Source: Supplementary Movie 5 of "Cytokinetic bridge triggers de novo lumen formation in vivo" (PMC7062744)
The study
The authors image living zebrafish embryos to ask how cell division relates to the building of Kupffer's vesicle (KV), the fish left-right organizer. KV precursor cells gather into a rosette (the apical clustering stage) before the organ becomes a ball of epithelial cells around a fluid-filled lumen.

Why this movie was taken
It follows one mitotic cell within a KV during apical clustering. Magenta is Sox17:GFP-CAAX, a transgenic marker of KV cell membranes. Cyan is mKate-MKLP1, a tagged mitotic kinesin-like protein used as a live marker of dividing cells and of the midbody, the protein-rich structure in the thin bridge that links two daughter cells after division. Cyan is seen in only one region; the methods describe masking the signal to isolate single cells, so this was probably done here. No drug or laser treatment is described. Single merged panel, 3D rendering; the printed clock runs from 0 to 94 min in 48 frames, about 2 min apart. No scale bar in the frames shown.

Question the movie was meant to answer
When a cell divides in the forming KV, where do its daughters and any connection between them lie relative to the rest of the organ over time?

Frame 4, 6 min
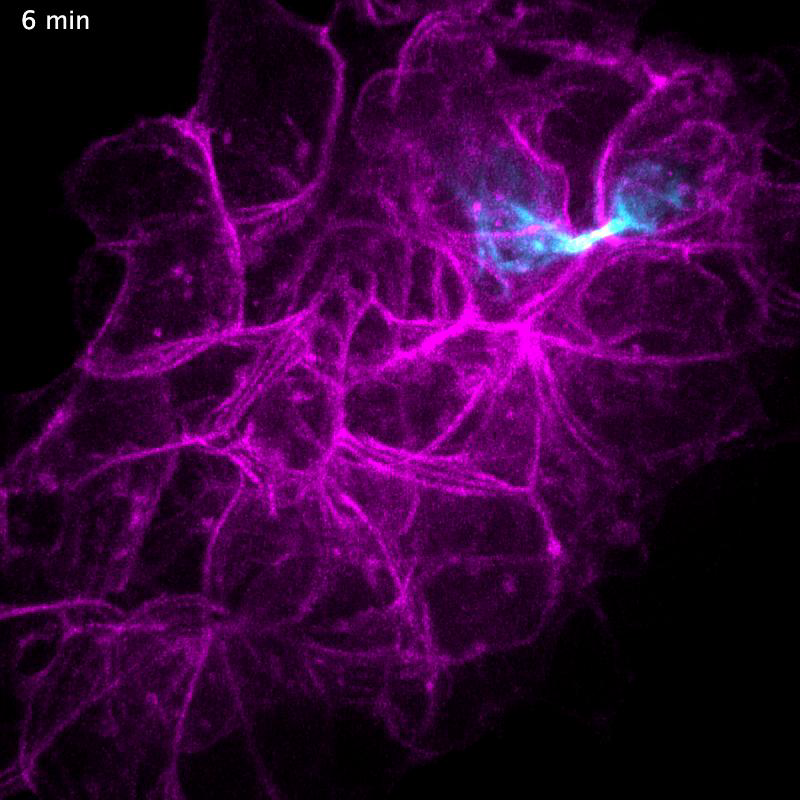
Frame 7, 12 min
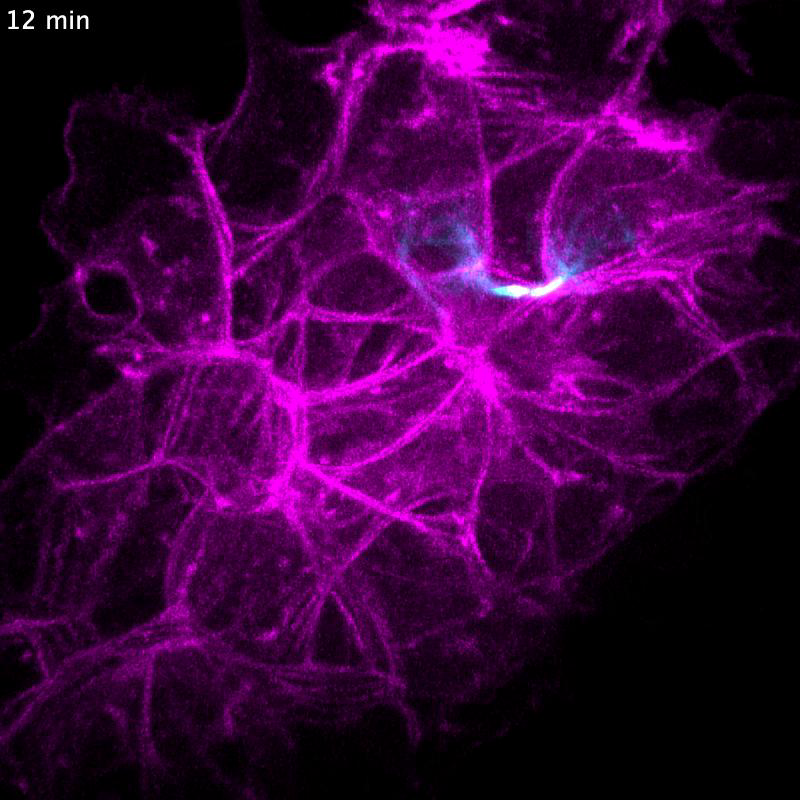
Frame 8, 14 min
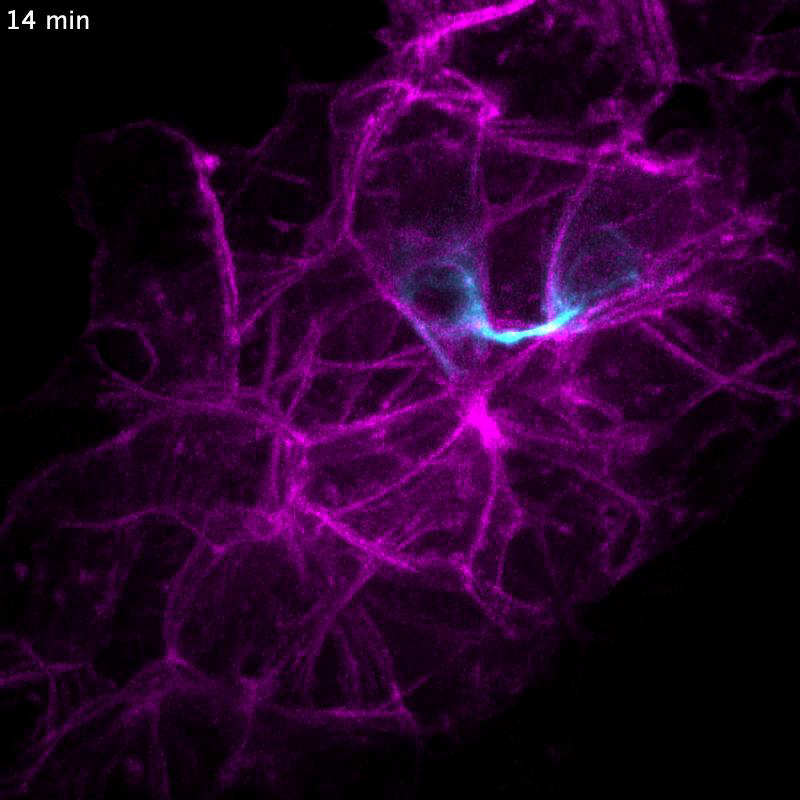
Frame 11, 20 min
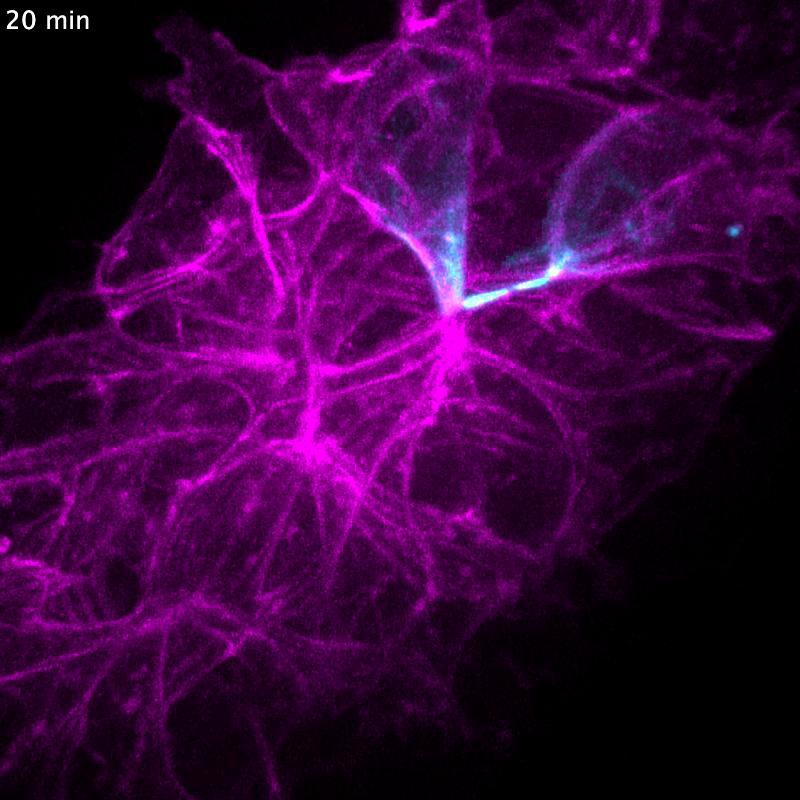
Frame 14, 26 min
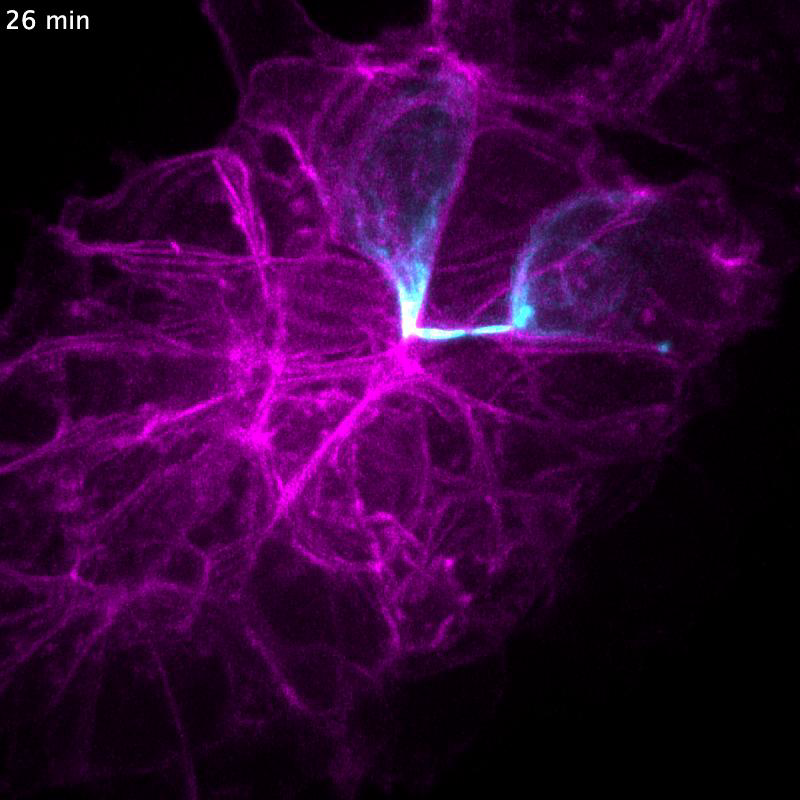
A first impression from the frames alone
A second, isolated MKLP1 spot travels near the sister, unconnected to the bridge. Seen: a tiny compact MKLP1 spot is visible at about 4, 8, 20, 24, 26 and 28 min. It starts near the sister's outer end and lies just below or outside her border by 24-28 min, with its distance from the bridge base tending to grow. It is not visible in the frames shown from 30 min. Inference: it could be a midbody remnant from an earlier division that she carried or shed, a fragment of spindle or centrosomal material, or another cell's midbody that the mask let through. An older remnant inherited by only one daughter would be a pre-existing asymmetry between siblings that integrate at different times. The earlier notes do not mention it.

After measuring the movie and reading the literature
Loose midbody-like dot beside the sister cell
A small dot of division protein beside one daughter cell is real, but when it can be checked it lies across a membrane from her, it resembles the many loose midbodies the paper already counts, and its blinking probably comes from hand-drawn masks.

When a Kupffer's vesicle cell divides, an MKLP1-rich bridge joins its daughters. The first reader saw a separate MKLP1 dot near one daughter and asked whether she carried an old midbody.

What cannot be tested comes first. There is one dot in one division, no unmasked data, no second midbody marker, no view before 4 min, and a six-minute gap between the two movies that show it. Its identity and origin are therefore inferred.

The dot is real: compact, well above background, in 8 of 13 frames from 4 to 28 min. In the other five the same measurement finds only 8-26 grey levels, against 57-236 when it is seen. Because it returns, these gaps are not biological loss. Methods describe surfaces outlined by hand for every plane and time point, so masking is the likely cause; focus may add to it.

Two parts of the description fail. Distance from her bridge base goes 134, 146, 191, 174, 136, 103, 145, 141 px, with no trend. And a matching dot in Movie 6, the same division mirrored, is bright at 34 and 36 min, dim at 38 and a trace at 40.

Movie 6 allows a test of ownership. In 3 of 3 frames, a line from the dot to the daughter's interior crosses a membrane ridge (178, 169, 101) higher than on any of 15 control lines drawn inside her in the same frames. So at 34-38 min a membrane separates dot and daughter. One result limits this: at 38 min the outer side of the dot has only weak membrane signal, so full enclosure by the neighbouring cell is not shown. It may sit at the organ's edge. Nor can earlier shedding be excluded.

The best reading is a bystander midbody or remnant outside her, about 75%. An MKLP1 aggregate is about 12%, her own older remnant about 8%.

The paper holds most of this. Fig. 3a shows the dot at 22 min just outside the enlarged box. Fig. 2d and Supplementary Fig. 3c label and count many peripheral midbodies, the latter with the same live marker, and Fig. 4b marks loose ones that move. Nearest outside work opened: HeLa cells take up released MKLP1 midbodies. All that is left as new is a rough track of one such dot.

A pre-existing asymmetry between the siblings is not supported. The reader's alternative, another cell's midbody let through by the mask, fits best but is unproven.

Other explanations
1. MKLP1 aggregate or debris from injected mRNA, about 12%. For: single marker, mRNA-injected protein (a check for the ablation embryos; assumed here), scattered puncta in Movies 4 and 7. Against: compact and bright like labelled midbodies; endogenous RacGAP shows the same peripheral puncta in fixed KVs. Not excluded.
2. Sister carried or shed an older remnant, about 8%. For: within roughly 100-200 px of her base throughout. Against: membrane between them in 3 of 3 testable frames; vertical offset changes sign. Shedding before 34 min is not excluded.
3. Fragment of this cell's spindle or centrosome, about 4%. For: late spindle fibres nearby at 4 min. Against: outside the spindle from first sight with no connecting trail. A different small spot inside the sister at about 14-20 min fits this better.
4. Detector or compression noise, <1%: 8 detections, contrast, Movie 6.

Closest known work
PMC7062744 (source, opened): nearest. Peripheral MKLP1/RacGAP midbodies counted around the KV; their fate is not followed in the passages read.
PMC6639393 (opened by keyword): HeLa cells take up released MKLP1-GFP midbodies and keep them; not zebrafish, not KV.
PMC12148018 (opened by keyword): KV mitoses and bridges; passages found do not treat loose midbodies.
PMC7994562 and PMC8034978 (abstracts only): secreted remnants engulfed by non-sisters; bridges in zebrafish gastrula epithelium.
Left as new: only a rough track of one such spot over minutes.

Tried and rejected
Growing distance: no trend. Loss at 30 min: contradicted by Movie 6. Whole-frame drift correction: jumps up to 59 px from tissue deformation, so not used (a check failed). Size against the lumen midbody: 68-113 px where clear, 0 above threshold at 16 min, versus 510-660 px; saturation, no conclusion. Enclosure by the neighbour: rays from the spot meet membrane on the sister side in all 3 frames, but only weak signal on the outer side at 38 min, which went against my earlier wording. Movie 7 counts are threshold-based and fall to 0 in the last two frames sampled.

